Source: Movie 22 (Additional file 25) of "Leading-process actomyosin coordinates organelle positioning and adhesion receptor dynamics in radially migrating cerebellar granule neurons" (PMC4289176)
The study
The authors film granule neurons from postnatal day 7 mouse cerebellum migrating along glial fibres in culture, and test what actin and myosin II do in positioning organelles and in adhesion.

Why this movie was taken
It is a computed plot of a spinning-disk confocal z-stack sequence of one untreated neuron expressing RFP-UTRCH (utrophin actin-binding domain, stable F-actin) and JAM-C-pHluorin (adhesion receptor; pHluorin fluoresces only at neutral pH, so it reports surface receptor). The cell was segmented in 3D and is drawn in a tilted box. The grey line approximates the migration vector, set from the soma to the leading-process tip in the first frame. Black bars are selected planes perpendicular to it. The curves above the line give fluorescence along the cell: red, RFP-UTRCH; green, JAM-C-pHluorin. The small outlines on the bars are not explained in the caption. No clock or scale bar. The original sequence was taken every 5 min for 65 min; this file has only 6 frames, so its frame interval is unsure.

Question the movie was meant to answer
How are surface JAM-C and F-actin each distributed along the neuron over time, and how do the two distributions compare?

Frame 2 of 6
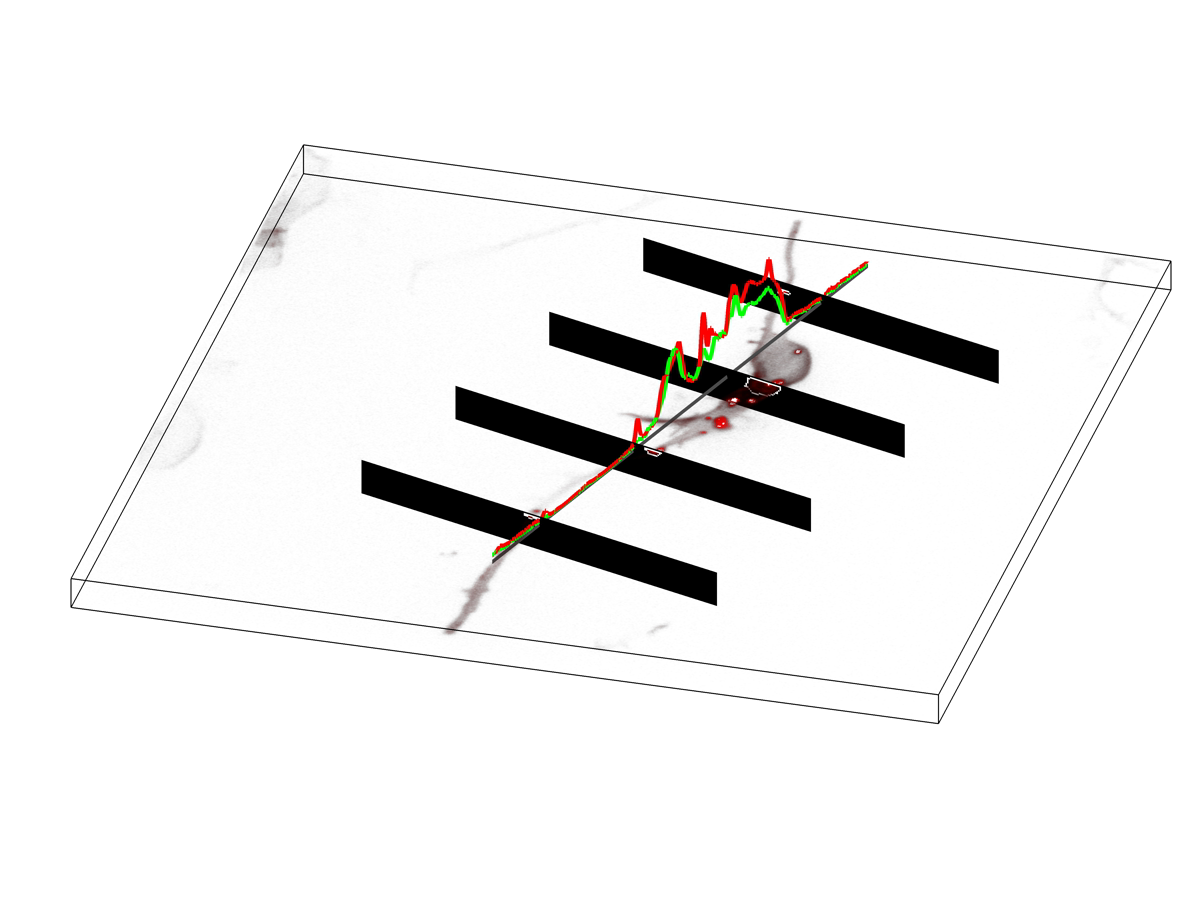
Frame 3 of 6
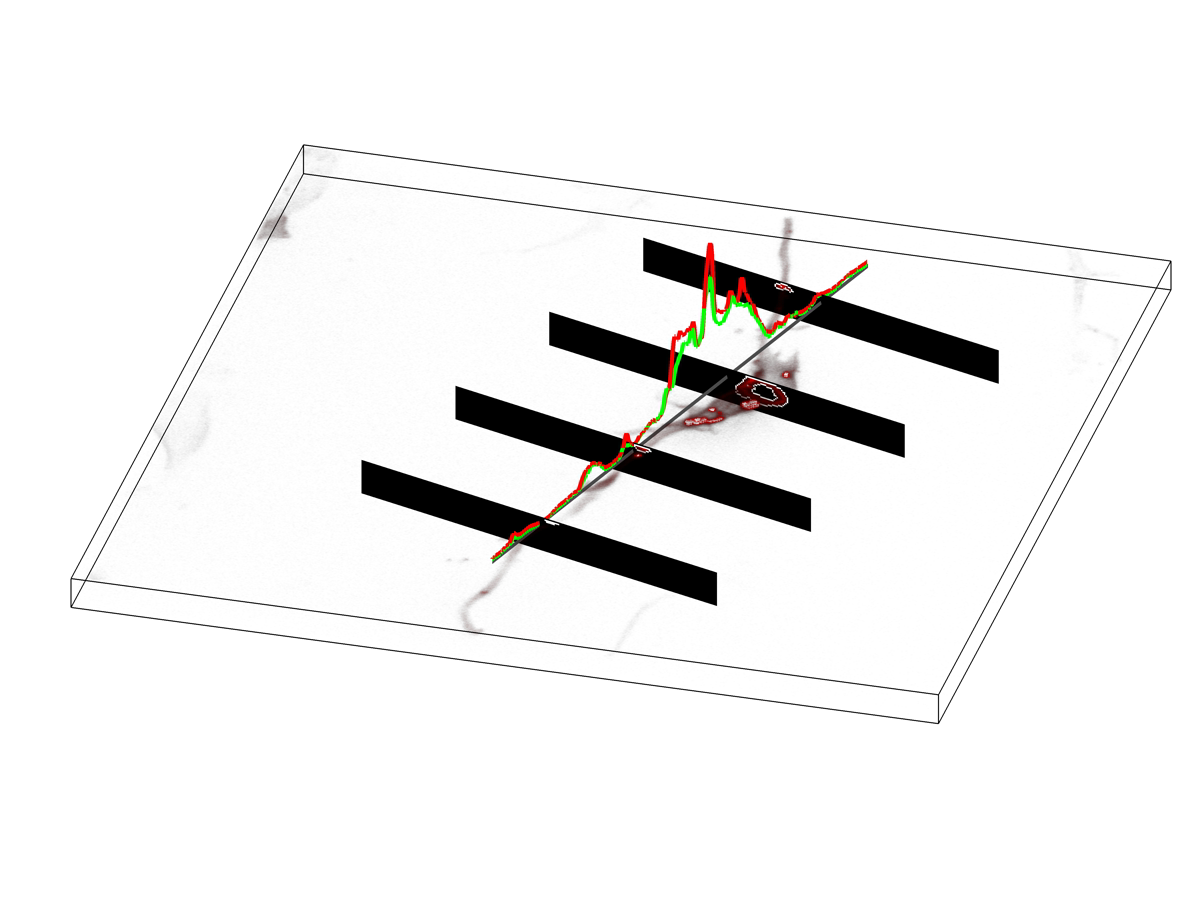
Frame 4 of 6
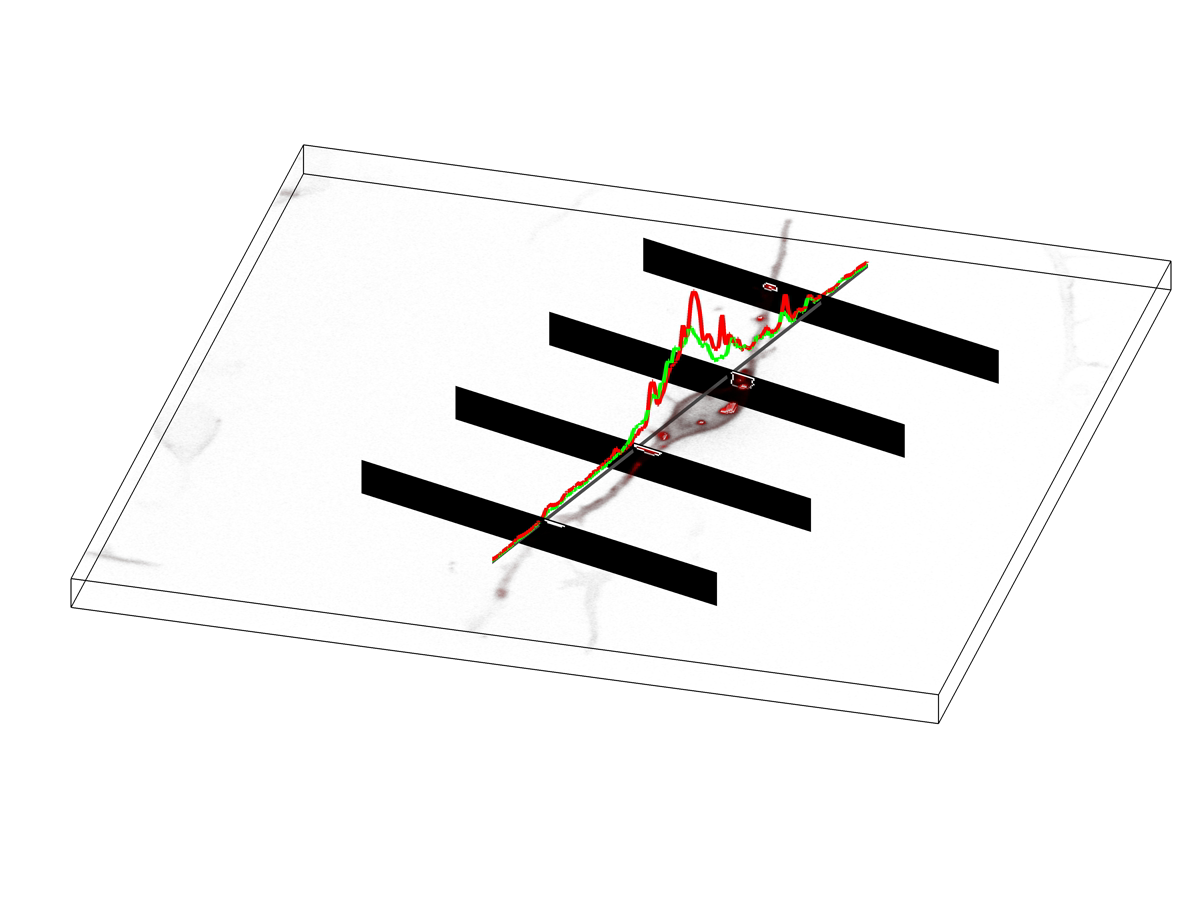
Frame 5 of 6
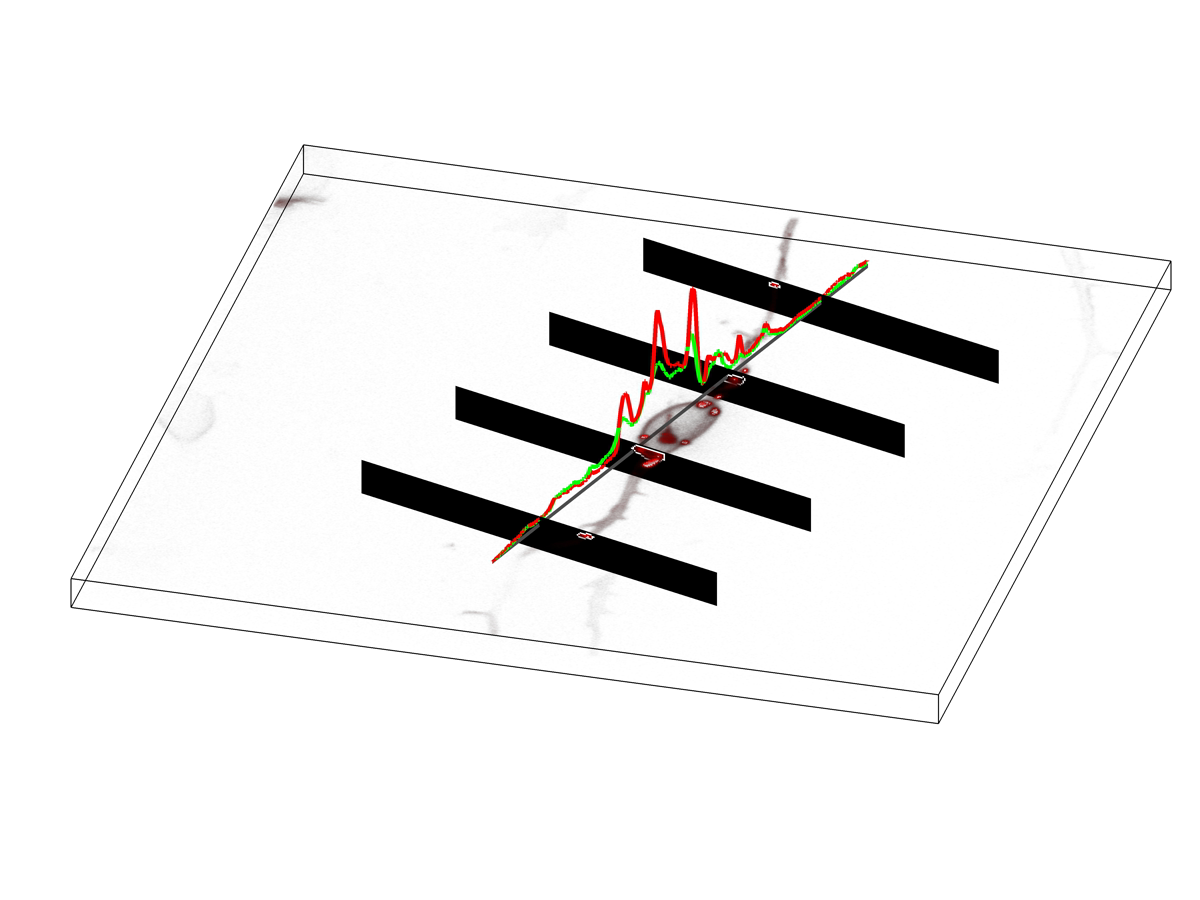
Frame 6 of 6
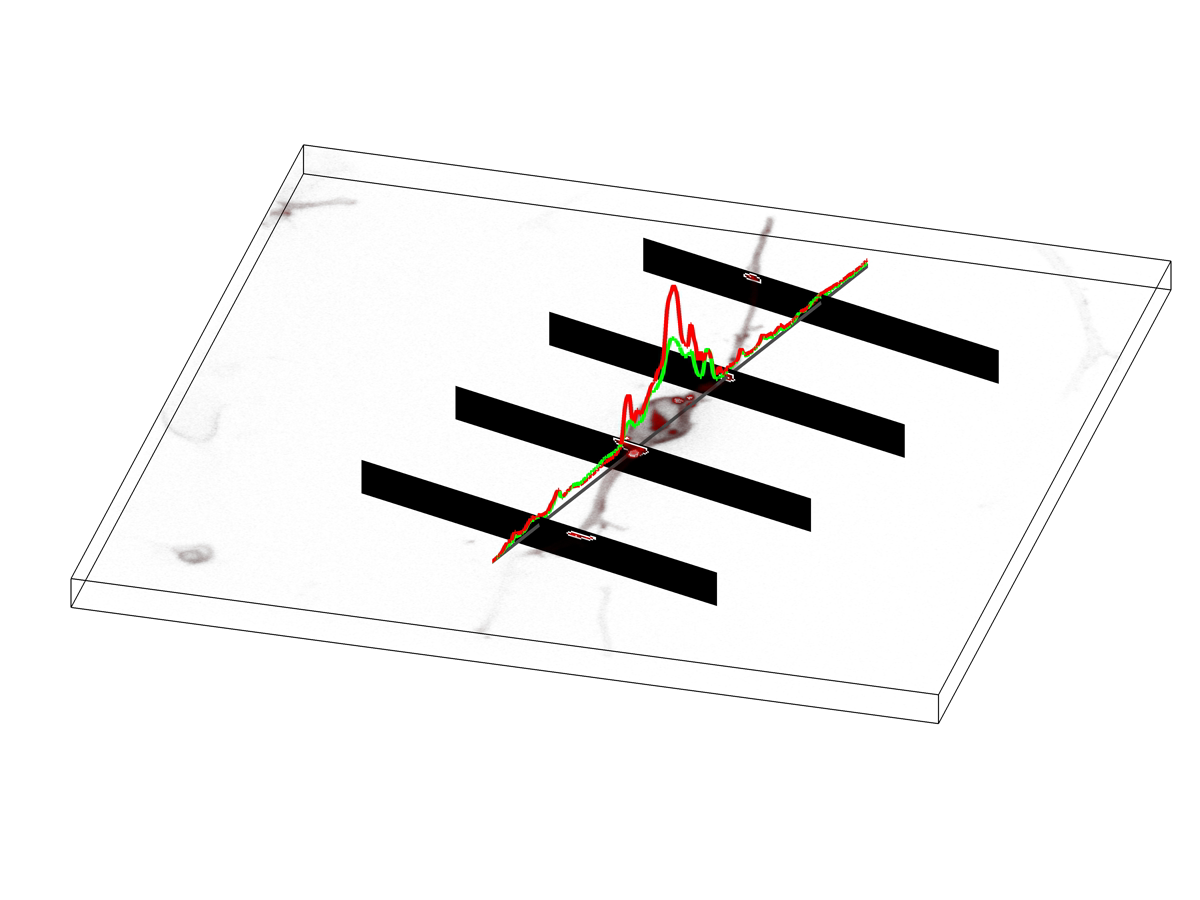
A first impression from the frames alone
The soma passes over a nearly stationary surface JAM-C cluster, which goes from front to rear. Seen: the JAM-C peak moves only about 3 µm along the axis while the soma's rear advances much farther, so the cluster passes from the front to the rear of the cell body, and it falls in frame 6. The channels are read exchanged, as in the notes. Established: pHluorin reports mainly surface receptor, and cells generally pull against held adhesions. Inference: a substrate-held JAM-C adhesion may serve first as an anterior anchorage and later as a rear adhesion that must be released. Identity across the long frame gaps is inferred.

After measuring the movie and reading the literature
Cell body slides past adhesion patches already reported
In the one cell filmed here, the cell body of a crawling young cerebellar neuron slides past a patch of the adhesion protein JAM-C, which goes from its front half to its rear edge; the source paper itself states, plots and discusses this.

Untested first: nothing here shows the glial fibre, force, or clusters at sub-minute steps. So the idea that the patch is held on the fibre, first as front anchor and later as rear tether, is inference, and it is also the kind of inference the paper makes.

What is seen is that in this one cell the soma passes one patch of surface JAM-C. The six plotted frames are a subset of Movie 21, at the times of Fig. 8A. In the plot, the peak over the patch shifts from 216 to 196 px of a 375 px axis in frames 3 to 6 and falls in the last. In the raw movie, at 5-min steps, the patch moves about 1.2 µm along the long axis while the soma advances about 12 µm, going from the front half of the soma (0.66) to its rear edge (about 0).

Several measurements go against a simple fixed patch. It moves 7.6 µm sideways, only about 3 µm of it shared by the trailing process. At frames 9-10 it gives way to smaller spots. Automatic linking finds 1 crossing track of 6, and that link is uncertain. Other clusters travel forward with the soma.

In 3 other cells that could be tested, one Cadm3 cell supports passing by eye and by linking, though a plaque there later moved 6.8 µm forward; one Cadm3 cell supports it by eye only; and one JAM-C cell goes against it, its rear plaque travelling about 8 µm with the soma before drug. So JAM-C passing is tracked in 1 of 2 raw JAM-C movies.

The best reading is a lasting adhesion site whose receptors exchange. The paper's own photobleaching, which the first reader asked for, gives a JAM-C recovery half-time of 1.94 s in control leading processes, lengthened to 17.34 s by blebbistatin and 10.63 s by jasplakinolide (Fig. 10). A patch followed for 40 min is then unlikely to be the same molecules. Replacement of one cluster by another, and flow that cancels soma advance, remain open.

None of this is new. The paper says the soma 'translocated past adhesion plaques originally located in the leading process', repeats it in its summary, Fig. 8 legend and Discussion, and plots it for this cell in Fig. 8B-C. Fig. 9 shows the drug arrest. Earlier work in SVZa neurons contrasts, with adhesion proteins mostly absent from the rear. The remaining lead, that some plaques are passed and others carried, is weak at 5-min steps.

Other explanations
1. Front cluster disperses and another forms at the rear, 0.35. For: A gives way to smaller spots at frames 9-10; new trailing-process spots appear then; automatic linking gives only 1 of 6 crossing tracks, itself uncertain. Against: unbroken A in frames 5-9, already falling from 0.65 to 0.42, with steps of at most 2.1 µm.
2. Carried rearward in the cell frame by actomyosin or membrane flow that cancels soma advance, 0.2. For: blebbistatin and jasplakinolide slow FRAP recovery and stop cluster motion. Against: nothing decisive; needs a glial marker.
3. Projection or drift artefact, 0.05. Passing is relative to the same cell's soma, so whole-frame drift cannot make it; absolute motion could change.
4. Exchanged curve colours mislead, under 0.05: Movie 21's labelled green channel shows the clusters.

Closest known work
PMC4289176 (opened): same cell, event and conclusion. Left as new: only a numerical track of one cluster and the mixed behaviour of plaques, neither strong.
PMC3062553 (opened): migrating SVZa neurons; adhesion proteins largely absent from the rear and linked to endocytosis in the dilation ahead of the soma; dynamin inhibition shifts adhesions to the rear. Differs in cell type, and predicts removal before passing.
PMC12350915 (opened passages): JAM-C review; passages read do not describe passing.
PMC7490296, PMC11790904 (found, not opened): forces and membrane tension in soma translocation.

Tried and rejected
Background registration for drift: too uncertain. Process position as sideways proxy: explains only part of the shift. Curve-channel correlation: many fit parameters, separates channels only in frames 5-6. Automatic soma front: jumps in Movie 21 frames 1-4, not used there. Automatic linking: soma detection fails at Movie 25 frame 6, so its frame 6-12 'crossing' (0.5 to -31.7 µm) was rejected; long links in Movie 27 may join different spots, so used only with the eye. Movie 24: looked at, not tracked. Blebbistatin movie: cannot test passing, plaque already at the rear.

